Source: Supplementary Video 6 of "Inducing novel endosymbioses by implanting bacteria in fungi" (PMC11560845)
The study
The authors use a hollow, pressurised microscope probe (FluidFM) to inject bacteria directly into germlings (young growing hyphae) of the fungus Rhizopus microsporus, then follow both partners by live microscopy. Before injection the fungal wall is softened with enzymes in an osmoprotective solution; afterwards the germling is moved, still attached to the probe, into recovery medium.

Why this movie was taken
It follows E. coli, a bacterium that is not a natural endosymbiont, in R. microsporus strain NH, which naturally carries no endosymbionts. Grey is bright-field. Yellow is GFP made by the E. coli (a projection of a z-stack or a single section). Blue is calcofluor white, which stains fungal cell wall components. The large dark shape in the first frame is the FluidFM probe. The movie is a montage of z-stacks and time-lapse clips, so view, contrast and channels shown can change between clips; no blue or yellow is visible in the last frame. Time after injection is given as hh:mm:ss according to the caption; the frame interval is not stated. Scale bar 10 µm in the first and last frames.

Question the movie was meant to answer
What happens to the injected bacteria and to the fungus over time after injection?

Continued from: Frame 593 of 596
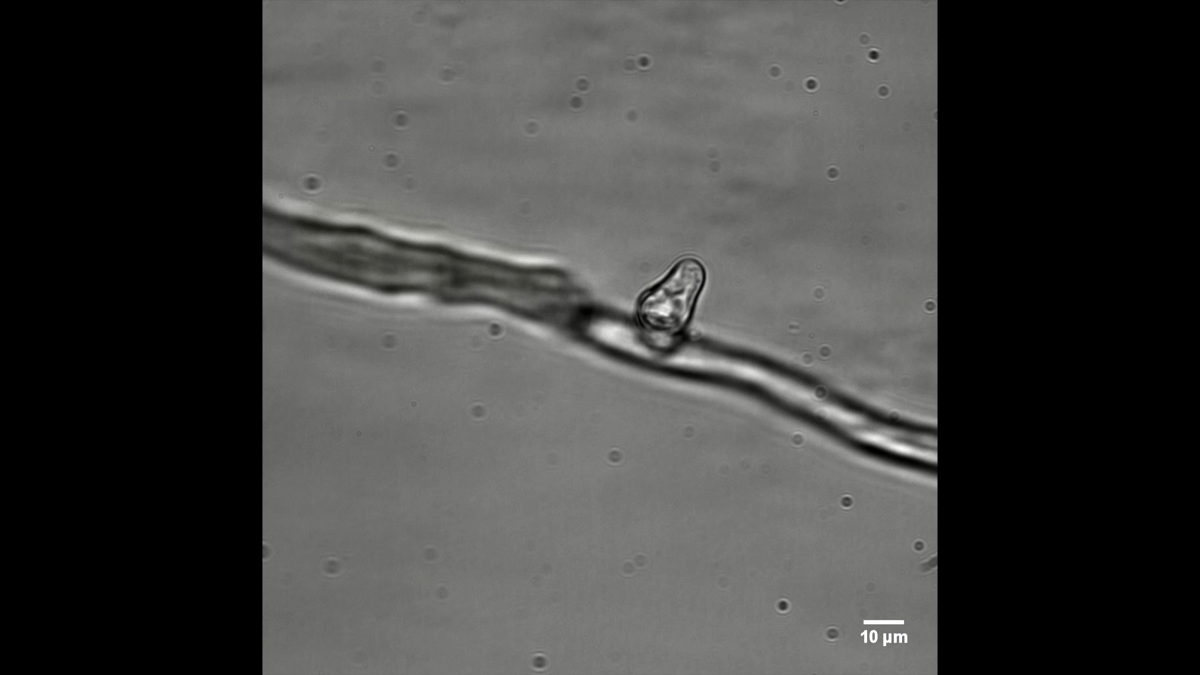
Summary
The fungus is a growing tube whose cytoplasm can carry bacteria, but which can divide itself into compartments. E. coli GFP appears at the injection site at 00:03, drifts about 8 µm toward the spore by 00:35 and partly returns. The signal then lengthens to about 14 µm by 04:05, doubling roughly every 50 minutes. The original tip stays stalled. From about 02:45 to 03:40 two calcofluor bands, probably septa, form across the neck. New hyphae then grow from the spore, the neck and the old tube, so the germling survived injection. Between about 06:00 and 07:00 the bacteria leave the old tube by its own new hypha, probably carried by cytoplasmic flow. They spread and multiply there until 09:52, slide back about 65 µm, and then pack a fixed stretch of about 400 µm. At 14:52 free bacteria lie beside it, probably released through a breach, and further pulses follow until at least 18:22. The rest of the mycelium grows without visible GFP. An untimed close-up shows packed bacteria ending at a calcofluor-positive band, probably a septum.

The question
The movie answers partly. Injected E. coli clearly survive and multiply within the fungus: frames 145–179 show early lengthening, and frames 267–345 show expansion into a dense column. The germling survives, regrows and branches (frames 179–419), while damage appears confined to the colonised hypha. Containment has two lines of evidence: bands at the neck (frames 145–179) that bacteria later line but do not cross, and the band at the end of the packed hypha (frame 549). Frame 391 (14:52) shows free bacteria, probably from a burst hypha, though the rupture itself is not seen. The movie does not show whether the bacteria slow fungal growth, whether the colonised compartment dies, or whether spores could inherit E. coli. A later paper states that E. coli injection gives non-viable, septum-enclosed bacterial compartments beside viable bacteria-free ones (PMC12663227). One germling without an uninjected or mock-injected control cannot settle the cause here.

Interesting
1. Only one of four new hyphae received visible bacteria, and it grew from the old tube, on the bacterial side of the neck band. Septa, rather than a choice of flow route, probably spared the others. I am confident of the route and fairly confident of the cause. Inject a diffusible dye or inert beads and test whether they cross the bands.

2. The neck bands form when only one bacterium, or a very few, are present. That makes injury, wall digestion or the attached probe plausible triggers; Rhizopus stolonifer also places septa after apical injury (PMC7138781). The later band beside packed bacteria may have a different trigger. Image membrane and chitin-synthase reporters over time, comparing live bacteria, killed bacteria, beads and puncture alone.

3. The bacterial column reverses before it stops. Loss of flow toward the tip, perhaps from a septum or plug ahead, would explain this, but neither is resolved. Track cytoplasmic granules and septum reporters together during this half-hour.

4. Free bacteria appear in waves while the column stays full. Bacterial growth may rebuild pressure and push cells through a breach that jams repeatedly. I am only moderately sure, because medium currents could produce the same waves. Image the breach rapidly under controlled flow, and compare dividing bacteria with growth-arrested ones.

